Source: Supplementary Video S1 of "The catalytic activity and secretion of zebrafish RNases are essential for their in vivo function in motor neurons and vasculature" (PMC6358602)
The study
The authors treat zebrafish embryos with NCI-65828, an inhibitor of angiogenin's RNase activity, or with terrein, a fungal metabolite reported to block angiogenin secretion, and examine motor neurons, trunk blood vessels and muscle.

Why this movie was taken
To record the movement of live embryos under a stereomicroscope. The study's conditions are 0.1% DMSO (control), 80 µM NCI-65828, and 20 or 30 µM terrein, added at 10 or 18 hours post fertilization (hpf). The embryos are probably those treated from about 18 hpf and filmed near 72 hpf, but the age is not stated for the movie. The study uses Tg(fli1a:EGFP) embryos (EGFP in vessels); the last frame is a colour transmitted-light image, with no fluorescence shown. The first frame is essentially black, and the file may join several clips; their order, and which treatment each shows, are unsure unless labelled. Many frames are repeats. Frame interval and scale are not given.

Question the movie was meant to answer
How do embryos in each condition hold their bodies and move, and do heartbeat and blood flow look different between conditions?

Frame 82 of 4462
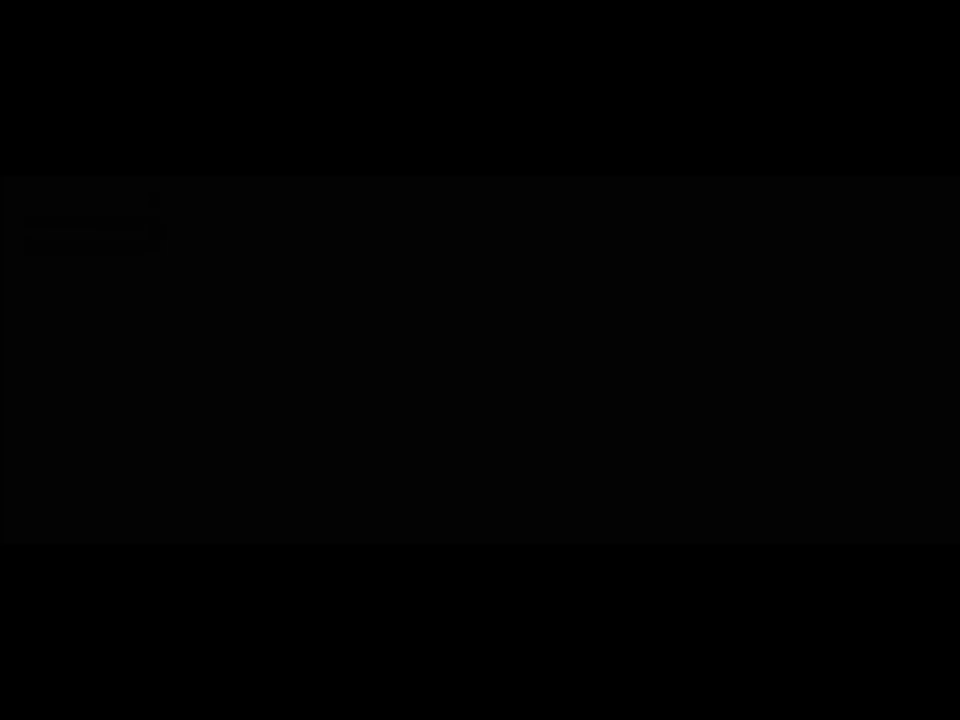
The living system here is the zebrafish embryo's trunk and its circulation. Spinal motor neurons send axons into the segmented muscle blocks and release acetylcholine, and the fibres contract. Alternating contraction of left and right sides bends the body and drives swimming, while muscle and notochord together hold the trunk straight. The heart pumps blood through the dorsal aorta, intersegmental vessels and veins. In untreated embryos at about 72 hpf, other work shows a regular heartbeat, brisk flow and quick escape responses to touch.

Angiogenin-like RNases are secreted proteins that, in other systems, enter endothelial cells and neurons, where they promote ribosomal RNA synthesis and cut tRNAs under stress. NCI-65828 should block their catalysis, and terrein their secretion. Adding drug at 10 hpf precedes primary motor axon outgrowth and vessel sprouting; adding it at 18 hpf falls near the start of axon outgrowth and shortly before intersegmental sprouting. A movement defect could therefore come from nerve, muscle, poor perfusion or general toxicity, which behaviour alone cannot separate.

No embryo is visible yet. An opening card says that embryos treated with NCI-65828 or terrein develop motor defects; that is the authors' conclusion, which the clips still have to show. The card then gives way to black, so posture, movement and heartbeat are all unknown.

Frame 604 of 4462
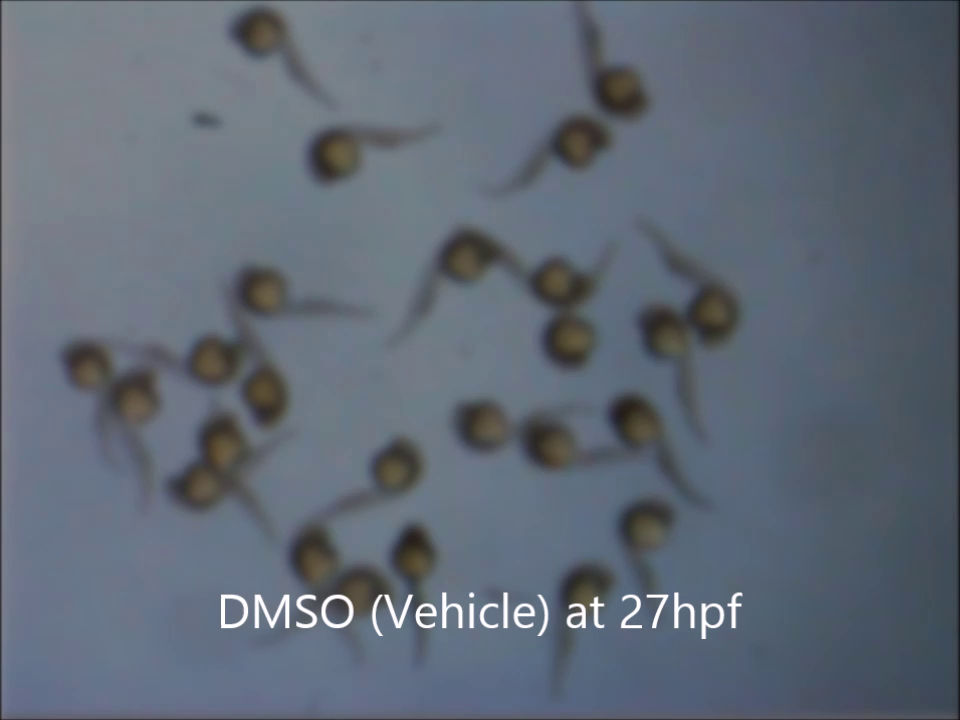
The vehicle embryos, labelled DMSO at 27 hpf, have extended a trunk and tail off the yolk, and this gives the control posture. In about two dozen embryos the head is still wrapped against the round yolk, while most visible tails project straight or in a gentle curve. Pressurised notochord cells and the segmented muscle around them probably hold this shape. The embryos lie free of their chorions, probably removed by hand since hatching normally comes later, so the tails can bend unhindered.

The movie's timeline corrects my expectation of 72 hpf alone: drug goes in at 18 hpf, before motor axon outgrowth, with recordings at 27 and 72 hpf and drug renewed at 48 hpf. In other work, primary motor axons have reached muscle by 27 hpf, spontaneous coiling is waning, touch responses are present and circulation is just starting. One view of these embryos cannot show movement, and heartbeat and flow are not resolved.

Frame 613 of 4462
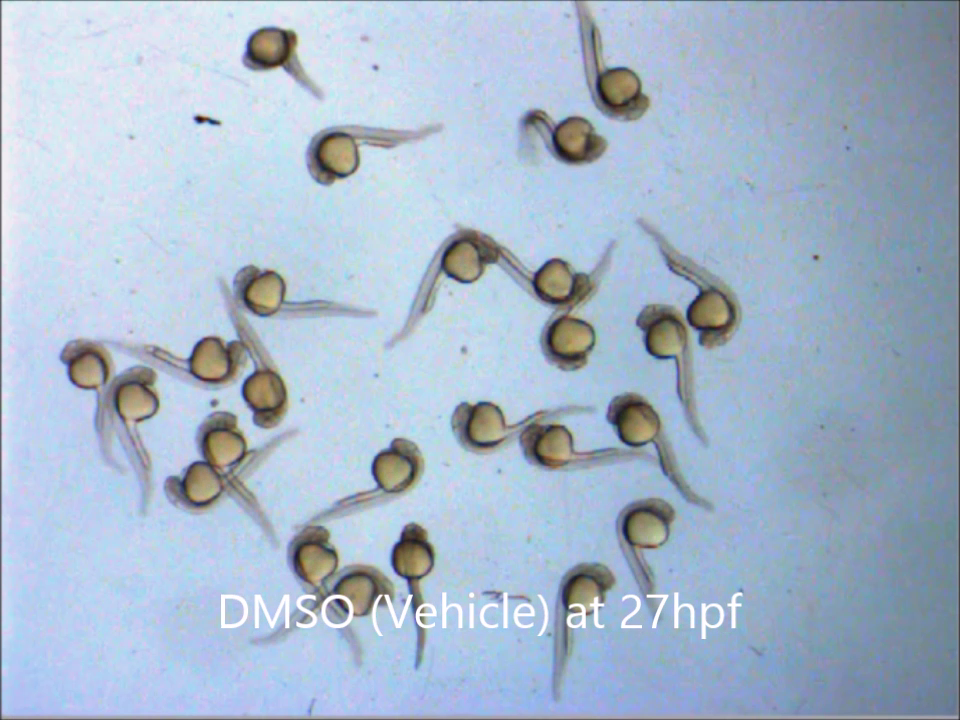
The control embryos' spinal motor circuit is already working at 27 hpf. One embryo near the top of the group, whose tail was extended before, now bends it sharply, and its tip is smeared by fast motion. Muscle on one side of the trunk is probably shortening as primary motor axons release acetylcholine onto it. The uppermost embryo has also shifted and its tail now looks shorter, so it probably moved or rolled, though a bend toward or away from the viewer would look similar.

Most neighbours keep their posture, which argues against a shared disturbance of the dish. In other work, coiling at this age comes from electrically coupled spinal neurons and needs no touch. No probe is visible, so these movements are probably spontaneous.

The sharper view shows heads curved around intact yolks and tails without strong curvature, supporting the earlier control posture. Heartbeat and flow remain unresolved.

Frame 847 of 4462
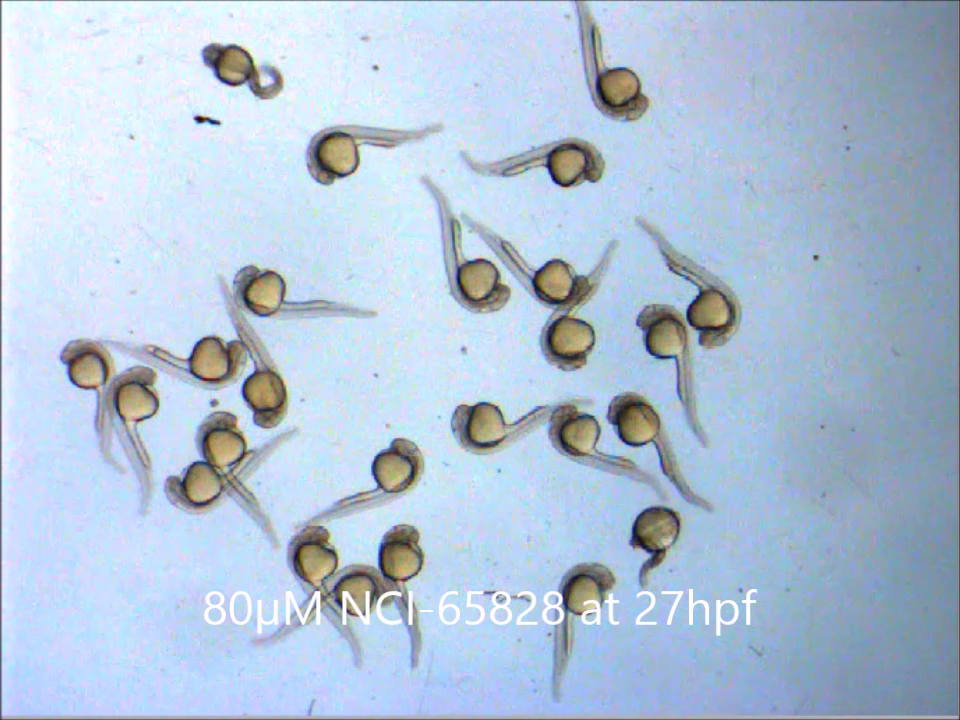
The control embryos keep producing brief, separate body contractions, each followed by relaxation. The embryo caught bending earlier soon re-extends its tail, probably as its muscle repolarizes and the stiff notochord recoils. A central embryo swings its trunk to a new direction, and another below it contracts sharply and settles reoriented, while most neighbours stay still. The uppermost embryo re-extends and later coils its tail into a near-complete ring, with no visible touch. Near the bottom, one embryo now rolls onto its side and another shortens its tail by bending. This asynchrony strengthens the case for each embryo's own spinal circuit driving the movement.

The NCI-65828 label should not yet be read as a drug effect: the same embryos and dish marks continue from the DMSO clip, so the caption probably arrived before its clip. The coil and bend now visible are therefore probably control behaviour. Heartbeat and flow remain unresolved.

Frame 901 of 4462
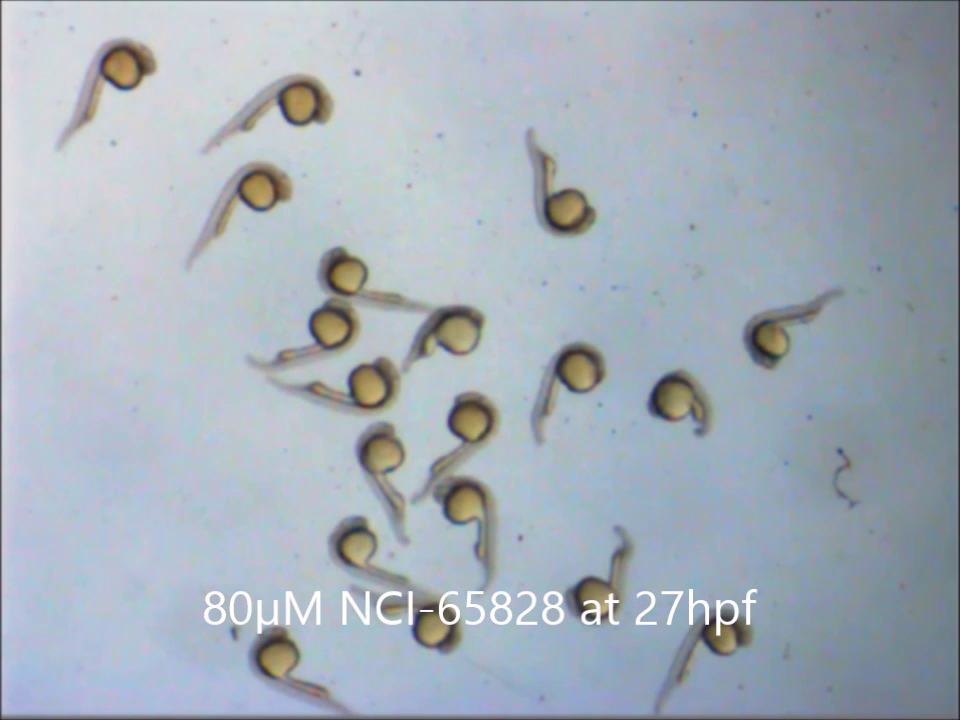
The treated embryos have still formed a head, yolk and elongated trunk, but several hold their tails differently from controls. The first caption was indeed early: the control clip ends here, after its uppermost embryo relaxes from the ring-like coil, and a new group of 19 visible embryos replaces it. At least three of these embryos are as long as controls when judged against their similar-sized yolks. Others are clearly shorter, and several tails are wavy or hooked at the tip, including one near the lower edge. The group is therefore mixed and not uniformly stunted.

In the affected embryos this probably reflects weaker axial extension or straightening, through tailbud growth, notochord stiffness or the surrounding muscle. Blocking RNase catalysis might slow growth by limiting ribosome production, but general delay or drug toxicity fits equally well, and tilt could shorten some tails. A hooked tip could also be a passing contraction. The newly revealed embryos keep nearly the same positions, but this moment is too brief and blurred to judge their movement. Heartbeat and flow remain unresolved.

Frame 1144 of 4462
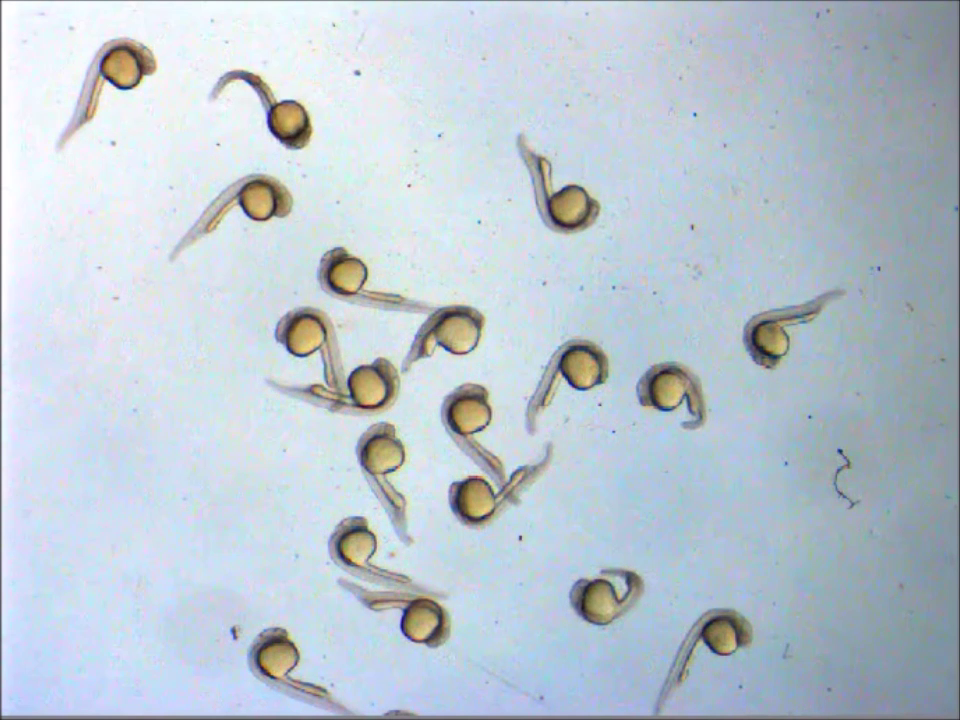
The NCI-65828-treated embryos are not paralysed: their spinal motor circuits still drive strong, brief contractions. At least seven embryos bend or coil at different moments, several folding the tail tightly against the yolk. The upper-right embryo coils and re-extends to nearly its old posture, while others, including the second from the upper left and two in the central cluster, settle facing new directions. This asynchrony, with no probe visible, again suggests spontaneous coiling.

Motor axons have therefore probably reached muscle and can trigger its contraction, so any drug effect on outgrowth has not abolished transmission by 27 hpf. Subtler branching defects remain possible. More coils are caught here than in the control clip, but sparse sampling cannot establish a higher rate.

The hooked tip near the lower edge was at least partly movement, since that tail nearly straightens, then coils again. The short-tailed embryo at right keeps its hook throughout, which suggests a lasting axial defect. Heartbeat and flow remain unresolved.

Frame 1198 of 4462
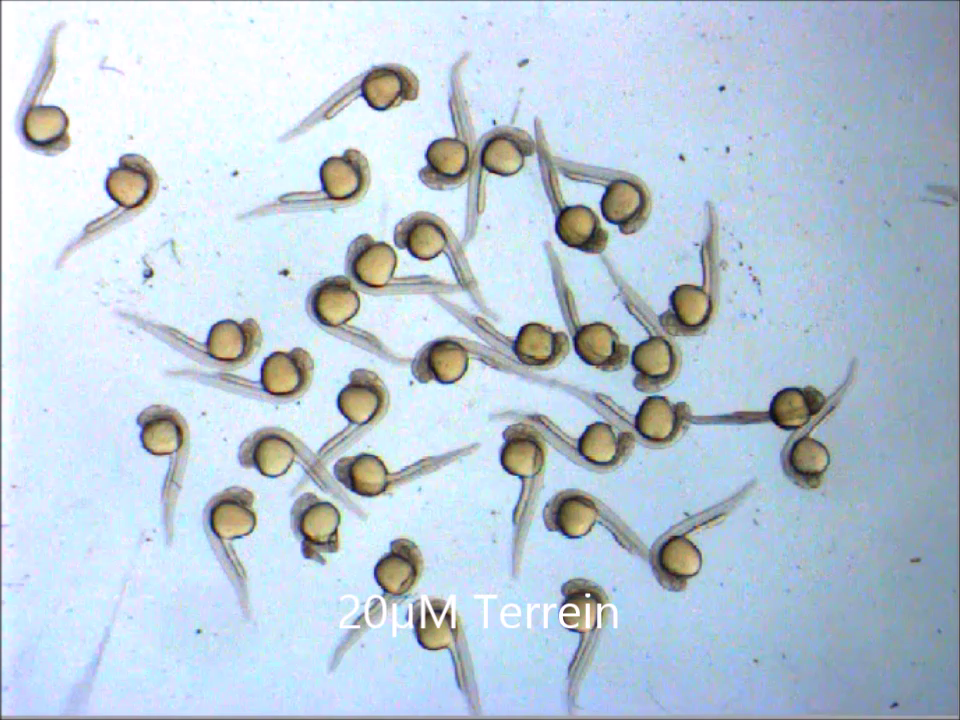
The embryos in 20 µM terrein have extended their body axes much as controls did. About 34 are visible, most with tails that are long relative to the yolk and straight or gently curved, without the lasting wavy or hooked shapes of several NCI-65828 embryos. Their shape suggests they are still near 27 hpf. At this dose, terrein has not visibly impaired axial growth or straightening. Secretion may be only partly blocked, angiogenin secreted before 18 hpf may suffice, or the NCI-65828 defects may be partly off-target; this movie cannot separate these.

Their spinal circuits also drive muscle already. One embryo in the upper right unfolds a bent tail and one near the centre appears to as well, while another at lower left folds its extended tail tightly against its yolk. The first terrein caption overlies the end of the NCI-65828 clip, where a central embryo makes a last coil. Heartbeat and flow remain unresolved.

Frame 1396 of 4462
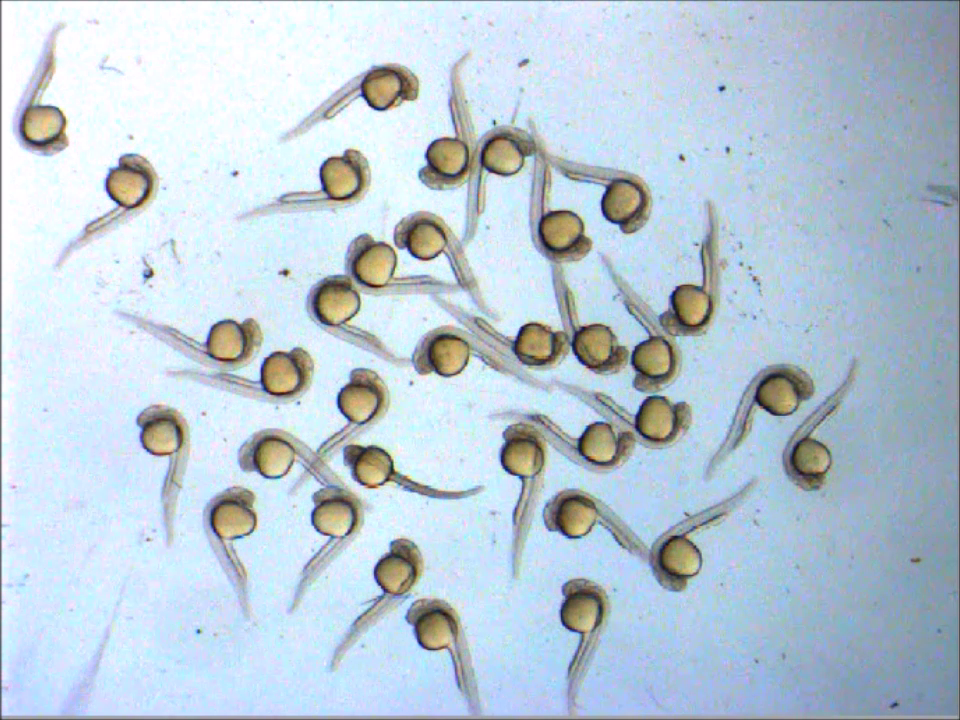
The embryos in 20 µM terrein complete contraction-relaxation cycles, so their motor axons probably already drive trunk muscle at this dose. The lower-left embryo that had folded its tail against the yolk unfolds it early and keeps it extended, probably as the contracted side relaxes and the stiff notochord recoils.

Other embryos change orientation. The far-right one, first seen along its dorsoventral axis with a narrow tail, settles on its side with the trunk turned. A left-central embryo briefly turns and recovers, then folds its tail sharply and re-extends it rolled, so the tail now lies narrow, dark and bowed. This shows directly that a coil can leave an embryo in a new roll position. One in the upper right swings round and stays there, probably after a similar coil whose fast phase is not caught.

Most embryos stay still and their tails remain long, without lasting hooks, which supports largely normal axial growth. Fewer coils appear than under NCI-65828, but sparse sampling cannot establish a lower rate. Heartbeat and flow remain unresolved.

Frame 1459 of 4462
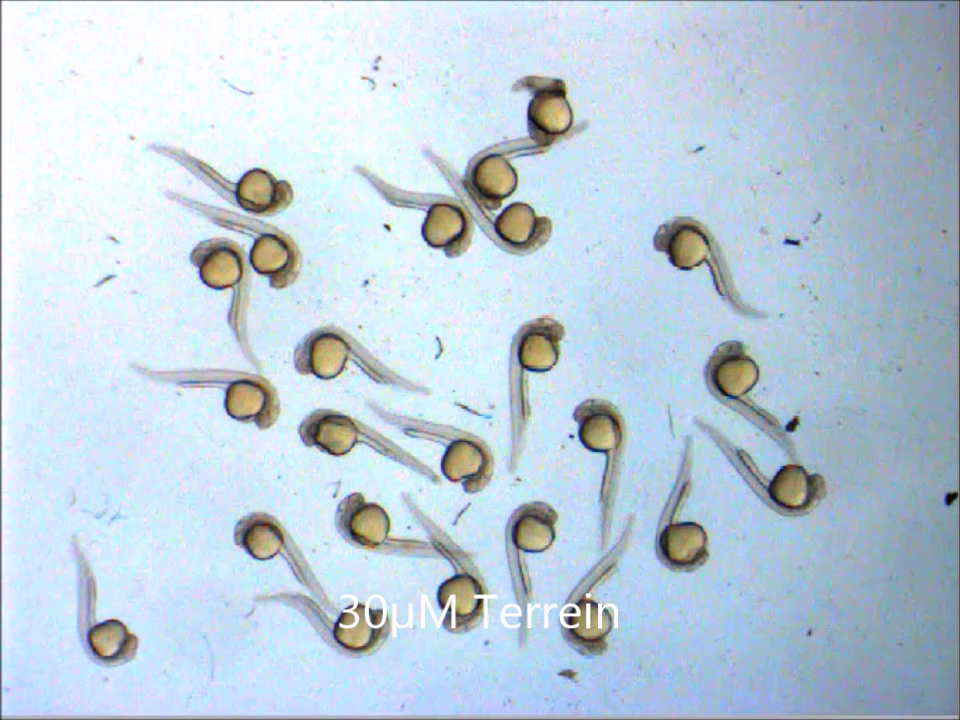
The embryos in 30 µM terrein have also built long body axes, so the higher dose has not obviously blocked trunk extension or straightening by about this stage. About 24 are visible, with heads curved around intact yolks and mostly straight or gently curved tails, resembling the control and 20 µM groups more than the hooked NCI-65828 embryos. Either partial block of secretion leaves enough RNase, or axial growth at this age does not depend on it; whether the drug reached its target is not shown.

One embryo at the top of the group holds a short, dark tail bent sharply beside its yolk. This is probably a coil, but it has not re-extended yet, so a lasting bend or tilt remains possible. The others barely move in this short view, too brief to suggest paralysis.

Just before the 20 µM clip ended, one embryo of its far-right pair folded its extended tail, further evidence that trunk muscle contracts strongly at that dose. Heartbeat and flow remain unresolved.

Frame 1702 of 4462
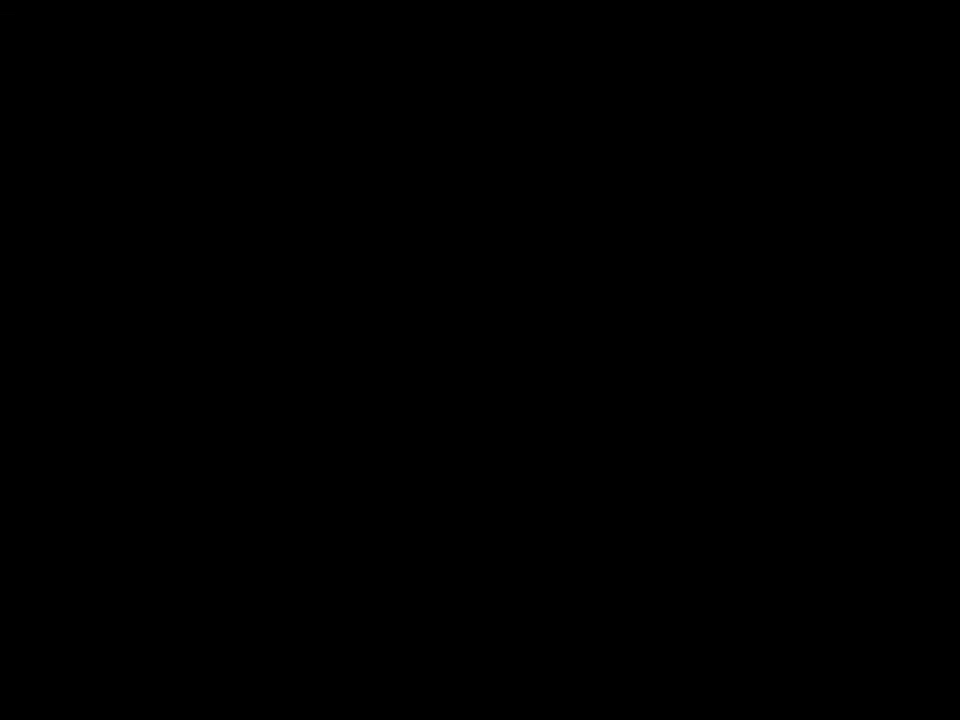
The embryos in 30 µM terrein coil vigorously and recover, so even at this dose their spinal neurons probably excite trunk muscle by about 27 hpf. At least six bend or fold their tails at different moments with no probe visible, which again suggests spontaneous activity in each embryo's own circuit. The top embryo's sharp bend was a passing contraction: it re-extends, coils again and straightens. The upper-left and lower-left embryos fold their tails tightly and later re-extend, while a centre-right one uncoils facing a new way.

After its coil, the upper-left embryo lies with its trunk crossing the yolk's midline, then rolls back onto its side, probably as it passively settles. None of these six keeps a hook, so the notochord and muscle can restore the axis. Normal-looking coils do not exclude finer motor axon defects, and sparse sampling cannot rank the doses.

The clip then ends in black, which says nothing about the embryos. Heartbeat and blood flow were not resolved in any group at this stage.

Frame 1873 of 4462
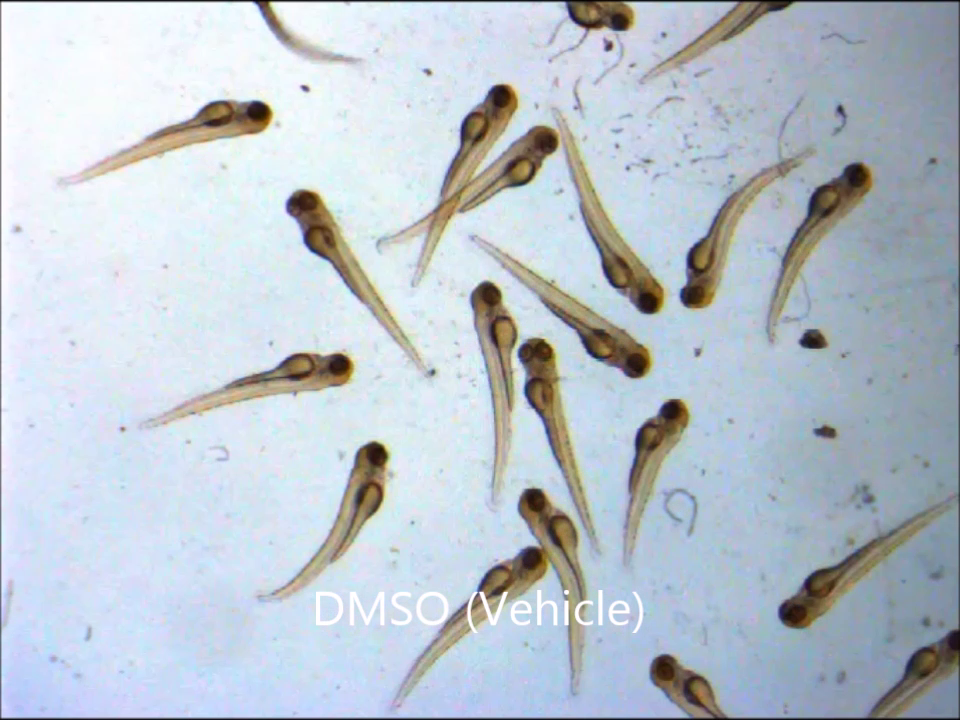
By 72 hpf, the control embryos have straightened the head away from the yolk, lengthened the trunk and used up much of the yolk, leaving a small oval sac with a tapering extension. Their eyes are now dark with retinal pigment. Most bodies are straight or gently bowed, without hooked tails, so notochord and trunk muscle probably still hold the axis; this is the control posture for the older treated groups.

Most embryos rest. One to the right of the central cluster, first showing both eyes, rolls onto its side while the dish and its neighbours stay still, so a small muscle contraction probably turns it. At the edge of the group another embryo appears, leaves and returns with its body smeared by motion, and a blurred tail then passes beside the group. This is probably one larva swimming, so at least one control is already active. In other work, spontaneous swimming is expected only at roughly four days (PMC4849578), so resting does not mean paralysis. Heartbeat and blood flow remain unresolved.

